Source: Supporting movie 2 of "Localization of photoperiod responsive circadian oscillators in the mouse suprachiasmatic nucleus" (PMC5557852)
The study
The authors culture horizontal slices of the suprachiasmatic nucleus (SCN, the circadian pacemaker) from mice kept on long or short days, and use luciferase reporters of Per1 transcription or PER2 protein to compare rhythms across the nucleus.

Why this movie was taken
It is the Per1, short-day example in a set of four (two reporters, two day lengths). An adult Per1-luc mouse was kept in LD6:18 (6 h light, 18 h dark) for 3-5 weeks, then a 100 µm horizontal slice, about 300 µm above the bottom of the brain, was cultured. Greyscale is bioluminescence; brighter means more Per1-luc reporter signal. Single panel showing the left and right SCN; top is posterior, bottom is anterior. One image per hour over culture days 1, 2 and 3; the printed number runs from 0 to 71, consistent with hours from the first image. The local time of the first image is not stated. Scale bar 300 µm.

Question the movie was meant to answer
How does the Per1-luc signal change over time in different parts of the SCN after short-day exposure?

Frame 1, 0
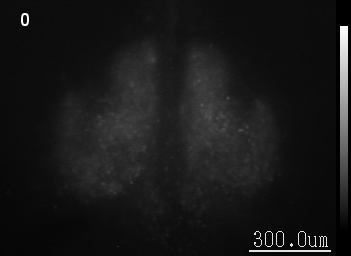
This slice holds the paired suprachiasmatic nuclei, the mouse's master circadian clock, separated by a dark midline where the third ventricle and its lining carry little reporter. In each neuron, CLOCK and BMAL1 switch on Per1, and the PER and CRY proteins then accumulate and repress that activation, closing a loop of about 24 h. Per1-luc reports the transcriptional arm of this loop, with some lag while luciferase is made and lost. Work in other SCN slices shows that neuropeptides such as VIP, along with other signals, couple the cells, yet regions still peak at different times. Long days tend to spread these phases and short days to draw them together, so this slice tests how tightly anterior, central and posterior cells keep time after LD6:18, now without light input.

At the first image Per1 reporter output is low in both nuclei, and roughly matched between them, so most cells are probably near the trough of their cycle. The tissue is not silent: a faint glow fills each nucleus from its posterior tip to its anterior margin, and scattered single cells, notably in the central part, stand out above it. These may be cells with a different phase or simply stronger expression. One frame cannot show whether Per1 is rising or falling.

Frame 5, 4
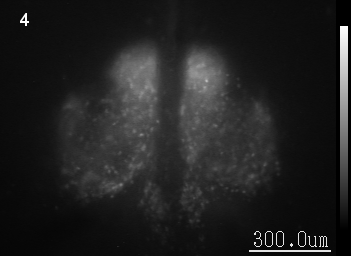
Per1 transcription is now climbing out of its trough, and the nucleus does not climb as one. After an hour with little gain, reporter output rises from about hour 2 in both nuclei, fastest at the posterior tips, which are the brightest regions by hour 4. Scattered cells along the anterior margin, beside the ventricle and in the paired anterior clusters flanking the midline also switch on, while the central and lateral tissue between them gains much less. This matches an early phase at the posterior end, although stronger expression or denser cells there could also make it brightest; peak times will decide.

Several central cells that stood out at hour 0, clearest in one nucleus, have faded as their neighbours rose. They were therefore probably finishing a later cycle, rather than simply expressing more Per1. In these cells PER–CRY repression may still be strong, while in the posterior cells it has presumably lifted enough for CLOCK–BMAL1 to drive Per1 again.

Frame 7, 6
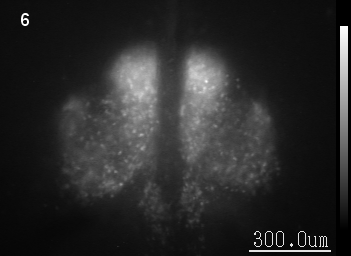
Per1 output keeps climbing, and the rise now takes in much of the medial nucleus. The tips still gain most, chiefly in their anterior part, on both sides, so they have not peaked. Cells along the ventricle just anterior to them brighten almost as much, as do many individual cells in the central tissue, while the lateral central tissue lags. CLOCK-BMAL1 drive is therefore probably strengthening across most of the SCN, with cells entering the rise at different times. This need not be a signal travelling from the posterior end: coupled cells with staggered phases would look the same.

The anterior margin behaves differently. Its rim of cells, distinct at hour 4, gains little and stands out less as the tissue behind it fills in, and a few of its brightest cells have already levelled off. The paired clusters flanking the midline still gain, but only modestly. These cells may be nearing an early, low peak, so the brightest region need not be the earliest. A fall there while the posterior tips still rise would show this.

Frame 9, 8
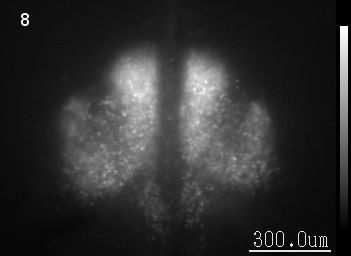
The main Per1 rise has moved from the posterior tips to the tissue anterior to them. Over these two hours the medial cells along the ventricle gain most in both nuclei, as their glow thickens and begins to join that of the tips. The tips remain brightest but gain less than before, and their extreme posterior edge has levelled off or dimmed slightly, so these cells are probably nearing their peak as PER-CRY repression builds again. The tissue just behind the anterior margin also brightens, by roughly 40%, while the centrolateral tissue between stays dimmer. All these regions are climbing together, and differ in how close they are to cresting. That could be a graded set of local phases; in rat SCN slices such a gradient appears as a phase wave from caudal to rostral and medial to lateral (PMC9578605), which need not mean that a signal travels.

Cells of the paired anterior clusters flanking the midline have levelled off or dimmed slightly, and several of the brightest cells of the outermost anterior rim have clearly faded. This supports an early, low peak there, though the fall is still small and needs later hours to confirm it.

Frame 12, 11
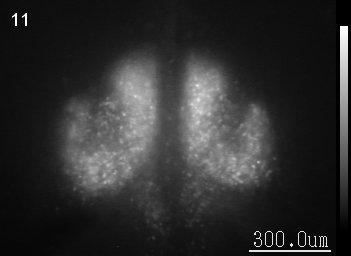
The posterior tips have passed their peak, so Per1 transcription there is being shut down, probably as PER-CRY repression catches up with CLOCK-BMAL1. After cresting near hours 7-8 their signal falls at every step, first at the extreme posterior edge and then further in, and by hour 11 the tips of both nuclei have lost about a third. Because luciferase must decay before the glow drops, transcription itself probably turned down earlier.

The medial cells along the ventricle crest at about hours 9-10 and hold most of their output, so the brightest tissue now lies anterior to the tips, most clearly in one nucleus. The tissue just behind the anterior margin still gains, by roughly a quarter over these three hours, and the lateral rim gains a little before levelling off, while the central tissue stays dimmer. Tips falling while these regions hold or rise shows a real phase difference, not just stronger expression at the tips. The order so far is graded, from posterior tip through the medial column to the anterior band, much like the caudal-to-rostral phase wave in rat slices; it fits neighbouring cells with staggered phases as well as a signal passing forward.

The anterior clusters flanking the midline keep fading, which confirms their early, low peak. They lie at the far end of this gradient yet crest close to the tips, so distance from the tips alone does not set phase.

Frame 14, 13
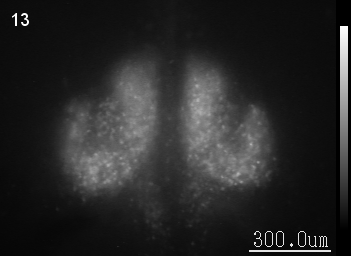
Per1 shutdown has now spread from the posterior tips into the medial cells along the ventricle. These cells held most of their output until hour 11, then dim at each hourly step in both nuclei, losing nearly a quarter, so PER-CRY repression has probably overtaken CLOCK-BMAL1 drive there too, a few hours after the tips. The tips keep falling, and the anterior clusters flanking the midline are fainter still.

The tissue just behind the anterior margin and along the lateral rim loses only about half as much. In one nucleus this anterior band is now as bright as any other part; in the other nucleus, the medial cells still exceed it. The two nuclei share the same regional order and timing, so they differ mainly in how bright one medial column is. The central tissue declines about as slowly as the band, and its single cells stand out more as their medial neighbours fade.

A loss of luciferin or of tissue health should dim all regions by a similar fraction, so this uneven fall fits staggered clock phases better.

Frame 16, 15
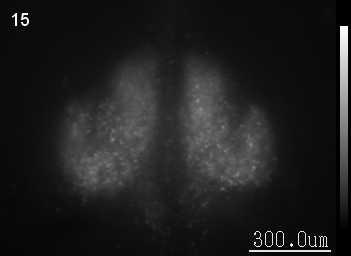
Per1 shutdown now takes in nearly the whole nucleus. The anterior band and lateral rim, which had held on longest, dim at both hourly steps in both nuclei, so PER-CRY repression has probably overtaken CLOCK-BMAL1 drive there too, a few hours after the posterior tips. The tips and medial cells keep falling and their glow flattens, so the regions now differ less in brightness. That evening-out does not mean their phases have converged: cells that peaked at different times can look alike as they approach the trough.

A few cells in the central tissue do the opposite. In one nucleus, a small group lateral to the medial column holds or brightens while its neighbours fade, as expected of late-phase cells still near their peak. This supports the earlier reading that bright central cells at hour 0 were finishing a late cycle, though whether these are the same cells is uncertain. Their persistence also argues against a general loss of luciferin as the sole cause of the dimming.

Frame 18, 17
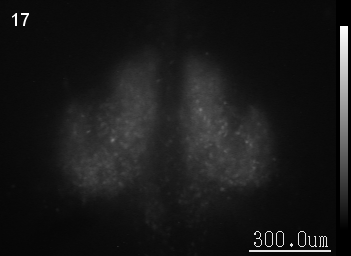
Per1 output keeps sinking toward the trough across both nuclei, and the anterior band, which held on longest, now loses it steeply. In the nucleus where that band rivalled the medial tissue at hour 15, it falls at both hourly steps to below the medial level. PER-CRY repression is therefore probably strong in most cells by now, while leftover luciferase still gives a fading glow. The posterior tips are dim and nearly featureless.

Single central cells resist this decline. In one nucleus, a cell lateral to the medial column stays bright as its close neighbours fade; in the other, several cells bordering the dim central area hold their signal, so the late-phase group is now evident on both sides. Phase can also differ between neighbours: of two bright medial cells side by side, one fades while the other largely persists. Coupling thus leaves local spread, though differences in reporter level could contribute.

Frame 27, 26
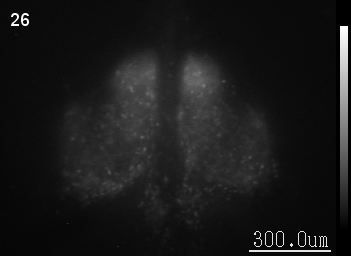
The slice has completed a trough and begun a second Per1 cycle without any light input, as expected of a self-sustained oscillator. Output keeps sinking after hour 17 and bottoms out around hours 22-23, when PER-CRY repression has probably begun to lift. By hour 24 the posterior tips and scattered cells along the anterior rim are brightening, and by hour 26 the tips dominate in both nuclei, while cells beside the ventricle and in the paired anterior clusters have also switched back on. Rim cells stand out at about hours 22-23, slightly before the tips climb strongly, which fits their early phase.

The late central cells stayed visible to about hours 20-22 in one nucleus, then faded as the rise began elsewhere, much as at hours 0-4. The central and lateral tissue again lags. This return of the regional order about a day later suggests stable phase differences, and the recovery rules out lasting luciferin loss or tissue decline as the main cause of the earlier dimming.

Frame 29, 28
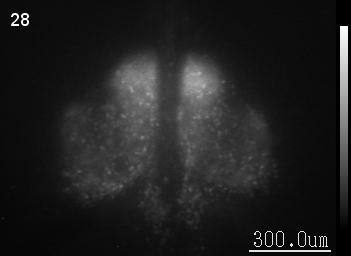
Per1 transcription is now rising steeply across the second cycle, again most strongly at the posterior ends of both nuclei. The tips gain at both hourly steps without levelling off, so CLOCK-BMAL1 drive there probably still outpaces returning PER-CRY repression. One tip is brighter than its partner, but both rise together, so the two sides differ more in reporter level than in timing.

The medial cells along the ventricle follow, brightening more modestly as a diffuse glow extends anteriorly from each tip. The paired anterior clusters fill in with more visible cells. The anterior rim gains less, and a few of its brightest cells stand out less against their neighbours, as on day one. The centrolateral tissue remains dimmest.

This stage resembles roughly hours 4-6, so the regional sequence is repeating about a day later. Diffuse glow could include light scattered from the tips, but individual medial cells also brighten, so their own Per1 drive is probably rising.

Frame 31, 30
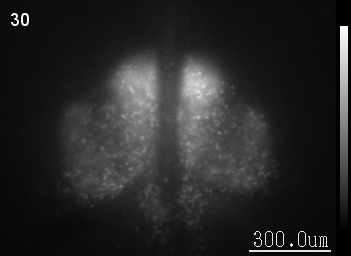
Per1 drive is now strengthening mainly in the medial cells along the ventricle, as it did around hours 6-8 of the first cycle. Their output rises at both hourly steps in both nuclei, and the glow now runs almost continuously from each posterior tip toward the anterior end. The tips remain brightest and still gain, but the increase lies mostly in their anterior part. At their extreme posterior edge the rise is slowing, so cells there are probably nearing their peak as PER-CRY repression returns.

The tissue just behind the anterior margin also fills in, making the outer rim cells less distinct, while cells of the paired anterior clusters gain only modestly. The centrolateral tissue lags again, although single cells within it stay bright. The repeated order without light input supports locally set phases held stable by coupling. The dimness of the tissue between tips and anterior band does not tell us its phase, so the regional order, which runs from the tips through the medial column, remains compatible with either a graded set of phases or a phase wave.

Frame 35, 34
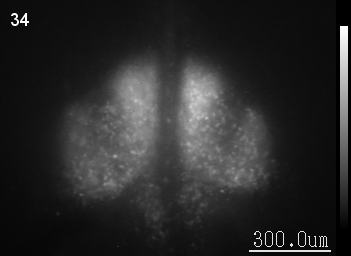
The posterior tips have passed their second Per1 peak, so PER-CRY repression is probably overtaking CLOCK-BMAL1 drive there again. Their output crests around hours 30-32, first at the extreme posterior edge, then falls at each hourly step, so the brightest tissue shifts anteriorly along the ventricle. The first crest came near hours 7-8, which puts the two roughly 23 h apart. This is better evidence for a stable period than the matching rises, although hourly images cannot fix it precisely.

The medial cells next to the tips gain until about hours 32-33 and then largely hold. The tissue behind the anterior margin and the lateral rim brighten on both sides until about hours 33-34 as more single cells switch on. Cells of the paired anterior clusters dim slightly meanwhile, repeating their early, low peak. Opposite changes in separate regions again point to staggered local phases rather than an overall change in luciferin or tissue health.

The second cycle is weaker, however. The tips reach almost their first-day level in one nucleus and about seven eighths of it in the other, while the anterior band and lateral rim reach only 70-80%. The oscillation is therefore damping, and unevenly; weaker rhythms in each cell, looser synchrony or reduced substrate could each contribute.

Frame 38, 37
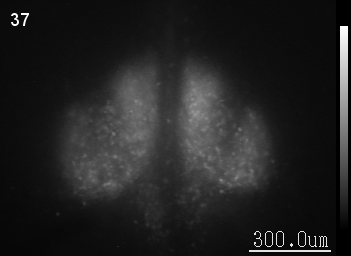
Per1 shutdown has spread from the posterior tips into the medial cells along the ventricle, much as at hours 11-13, one day earlier. The medial cells in both nuclei, which were largely holding at hour 34, now dim at each hourly step and lose more than a quarter, so PER-CRY repression has probably overtaken CLOCK-BMAL1 drive there too. The tips and paired anterior clusters fade further. The anterior band and lateral rim lose only about half to two thirds as much. In contrast to day one, the band stays dimmer than the medial column in both nuclei, because it took part less strongly in this cycle.

Single cells depart from the regional trend. In one nucleus, a bright cell in the anterior central tissue fades by hour 37, while another beside the medial column emerges over these hours. The latter is probably an early sign of the late-phase central group, again showing that coupling leaves phase differences between nearby cells.

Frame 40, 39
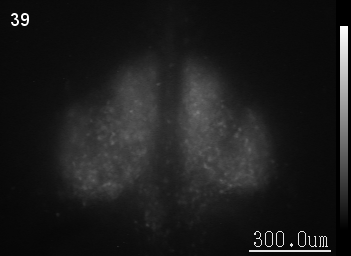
Per1 shutdown now reaches nearly the whole nucleus, repeating the state seen around hour 15. The medial cells and posterior tips dim at both hourly steps on both sides, and the anterior band and lateral rim now fall too, including several bright cells at the anterior margin. PER-CRY repression has probably overtaken CLOCK-BMAL1 drive in these last regions, while remaining luciferase keeps them glowing and the regions even out in brightness.

The late-phase central cells resist again. Lateral to one medial column, a small group holds or brightens slightly while the adjacent medial tissue fades; in the other nucleus, cells bordering the dim central area largely keep their signal. This supports the hour 37 reading that the cell emerging there belonged to the late group. The group's return about a day after its first appearance suggests these cells keep a stable delay relative to their neighbours, rather than drifting freely.

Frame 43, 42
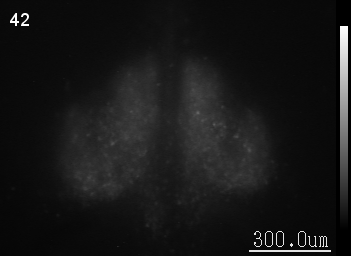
Per1 output is sinking toward its second trough in most cells, probably because PER-CRY repression is strong across the tissue and the remaining glow comes increasingly from luciferase made earlier. The posterior tips, medial cells and anterior band dim at each hourly step in both nuclei, and the many bright cells along the anterior margin at hour 39 have largely merged into a weak, even glow. This resembles hours 17-18, a day earlier.

The late-phase central cells now stand out because they lose so little. In one nucleus, the small cluster beside the medial column and several cells bordering the dim central area keep most of their signal; in the other, much of the corresponding group fades, leaving one or two cells. One medial cell also persists as its surroundings darken, so lateness is not confined to one region. These cells are probably still transcribing Per1, or shut it down later, although a higher reporter level could also keep them visible longer.

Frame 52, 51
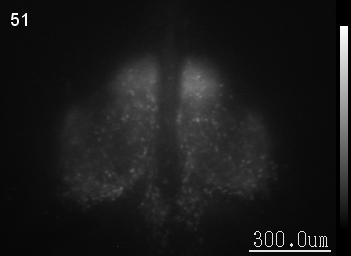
The slice has passed its second trough and started a third Per1 cycle, so the oscillation persists in culture without light. Output bottoms out around hours 45-46, about a day after the trough at hours 22-23, as PER-CRY repression presumably lifts. The late central cells, including the cluster beside one medial column, fade over hours 44-46, just before the new rise, completing their delayed cycle again.

The first cells to switch on are not in the tips. Single cells bordering the ventricle and along the anterior rim emerge by about hours 46-48, while the tips are still dim. The tips then climb steeply between hours 48 and 51 and become the brightest tissue in both nuclei, as the paired anterior clusters fill in. This strengthens the early phase of the rim, and shows that some cells beside the ventricle lead too, although the medial column as a whole follows the tips. The centrolateral tissue lags again, so regional phase order has largely survived two cycles.

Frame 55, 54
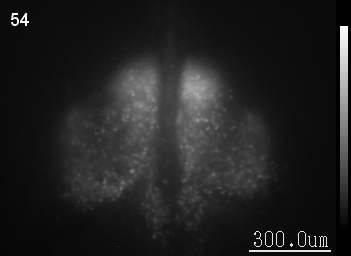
Per1 drive is strengthening through the posterior and medial SCN for a third time, and the main gain is moving anteriorly along the ventricle as it did around hours 28-30. The tips brighten at each hourly step in both nuclei, but mostly in their anterior part, while the extreme posterior edge gains little by hour 54. Cells there are probably nearing the point where PER-CRY repression matches CLOCK-BMAL1 drive.

The medial cells now join the tips in a nearly continuous column on both sides. Some of this haze is probably scattered light, since the dark midline between the tips also lightens, but single medial cells brighten too, as do cells just lateral and anterior to one tip. The tissue behind the anterior margin fills in, so rim cells stand out less, while the paired clusters change only modestly. The centrolateral tissue still lags, so regional phase differences persist into the third day without light.

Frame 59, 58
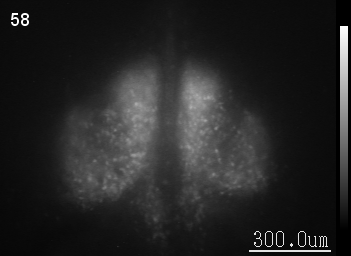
The posterior tips have passed their third Per1 peak, with PER-CRY repression probably overtaking CLOCK-BMAL1 drive there while cells farther anterior are still in their rising phase. Tip output crests around hours 54-56, first at the extreme posterior edge, then falls at each hourly step on both sides. The previous crest came at about hours 30-32, so the tips still run close to a daily period, within the limits of hourly sampling.

The medial cells along the ventricle brighten meanwhile, especially toward their anterior end, where new single cells stand out, and each column is now more even along its length. The anterior band also fills in, and cells of the paired anterior clusters begin to fade, repeating their early, low peak. Phase differs locally too: one bright cell near the anterior end of a medial column dims as its neighbours rise. Because the medial cells gain while the tips dim, their rise cannot be mainly light scattered from the tips.

The rhythm keeps damping: this tip crest is a quarter to a third below the second, although the intervening trough was no lower than the one before. Individual tip cells also swing less, so looser synchrony cannot be the whole cause.

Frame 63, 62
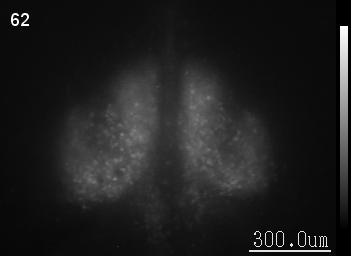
Per1 shutdown has spread from the posterior tips into the medial columns for a third time. The tips keep falling, and the medial cells, still gaining up to hour 58, change little at first, then dim clearly in both nuclei from about hour 60. PER-CRY repression has probably overtaken CLOCK-BMAL1 drive there, about a day after the matching stage at hours 34-37. A bright row of cells at the anterior end of one column holds until about hour 60 before fading, in step with the column around it. The anterior band crests around hours 59-60 and loses less, yet stays dimmer than the medial tissue in both nuclei, while the paired anterior clusters sink further.

Late cells reappear on schedule: beside the medial columns of both nuclei, single cells become distinct by about hour 60 and persist as the columns fade, much as at hours 36-37. Near one posterior tip, one cell reaches its brightest at hour 62 while its immediate neighbours, which crested some seven hours earlier, keep dimming. It was also later than its neighbours in both previous cycles, so it probably holds a late phase rather than just a higher reporter level.

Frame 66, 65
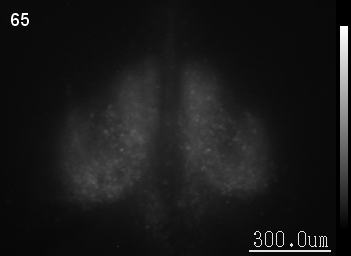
Per1 shutdown has reached nearly every region for a third time, about a day after the matching stage at hours 39-42. The medial columns dim at each hourly step in both nuclei, and the anterior band, which had lost less until hour 62, now falls as well, its many bright cells merging into a weak, even glow. PER-CRY repression is probably strong in most cells, so the remaining signal comes increasingly from luciferase made earlier.

A few cells resist. Beside one medial column, late central cells lose less than the tissue around them, and one toward its anterior end stays distinct throughout. In the other nucleus, a cell near the anterior end of the column holds its signal while its neighbours fade, so late phase is again not confined to the central group. The late cell near the posterior tip, brightest at hour 62, now dims at every step, so it is strongly delayed relative to its own neighbours yet turns down before the latest central cells.

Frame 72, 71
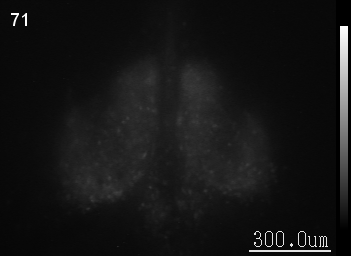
The SCN completes its third Per1 cycle and begins a fourth, still without light. Output falls across both nuclei to a trough around hours 68-70, roughly a day after those near hours 22-23 and 45-46. The late central cells beside one medial column, and the persistent cell near the anterior end of the other, fade mostly by hours 68-69, closing their delayed cycle.

Individual cells bordering the ventricle switch on from about hours 68-69 while the surrounding tissue still dims, so PER-CRY repression has probably lifted there first. Cells in the anterior rim and paired anterior clusters then stand out by hours 70-71, when the posterior tips show only a slight diffuse gain. This repeats the order at hours 46-48, supporting an early phase in scattered ventricular and rim cells ahead of the tips' main rise. Across three days, then, local clocks keep staggered phases around a shared daily rhythm, probably held by coupling.

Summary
The SCN keeps time through a loop in each neuron: CLOCK-BMAL1 drives Per1, then PER and CRY proteins repress that drive. Per1-luc reports the transcriptional arm, with some lag. Over 71 hours without light input, the slice completed three cycles and began a fourth. Troughs fell near hours 22-23, 45-46 and 68-70, so the rhythm is roughly daily. It also damped: the whole-slice swing shrank by about a fifth and then a quarter or more, because peaks fell while troughs hardly changed.

Each cycle ran in a similar order. Some cells of the anterior rim, beside the ventricle and in the paired anterior clusters lit early. The posterior tips then dominated, cresting near hours 7-8, 30-32 and 54-56. The medial columns crested near hours 9-10, 33 and 58, and the anterior band last among the large regions, near hours 11, 34 and 59. A few central cells stayed bright until just before the next rise. Coupling probably maintains these staggered phases, although this movie does not test it.

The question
After short-day exposure, Per1-luc cycles about daily throughout this slice, but peak time grades across the nucleus. The posterior tips lead the medial columns by about two to three hours and the anterior band by about four, resembling the caudal-to-rostral phase wave of rat slices (PMC9578605). Many cluster cells and some rim cells are early, and some central cells late. Hours 30 and 51 show tip dominance; hour 13 shows the signal shifted to the medial tissue and anterior band; hours 0 and 71 show low output.

The movie answers the descriptive question clearly for one slice, but the wider question only partly. In the companion long-day Per1 slice, fitted phases spread more widely across the tissue (standard deviation about 2.4 h against 1.0 h in the first cycle). That is the expected direction, but one slice per day length cannot establish it, and without local time peaks cannot be related to dawn or dusk.

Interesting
First, late cells recur near hours 15-20, 39-44 and 60-68, mostly in the central tissue. Of about 50 cells that peaked late in the first cycle, more than half were late again in the second, far above chance, so many keep their delay; a late cell near one posterior tip did so in all three. VIP, GRP and AVP staining could identify them; blocking VIP receptors would test whether coupling holds their delay.

Second, scattered ventricular and rim cells light before the tips' main rise at hours 46-48 and 68-71. The earliest of them still lead the earliest tip cells by one to two hours when each cell is scaled to its own amplitude, so brightness alone does not explain it, although dim cells are noisy. They could be early oscillators, perhaps pacing others; selectively silencing them would test this.

Third, the damping is uneven. From day one to day two the anterior band and lateral rim lost 20-30% of their peak, the tips less. On day one the band rivalled the medial tissue in one nucleus; it did not do so again. Tip cells swung less individually without spreading in phase, so loss of synchrony is not the only cause. Fresh luciferin, and a second reporter imaged in depth, would separate substrate loss from weakening clocks.

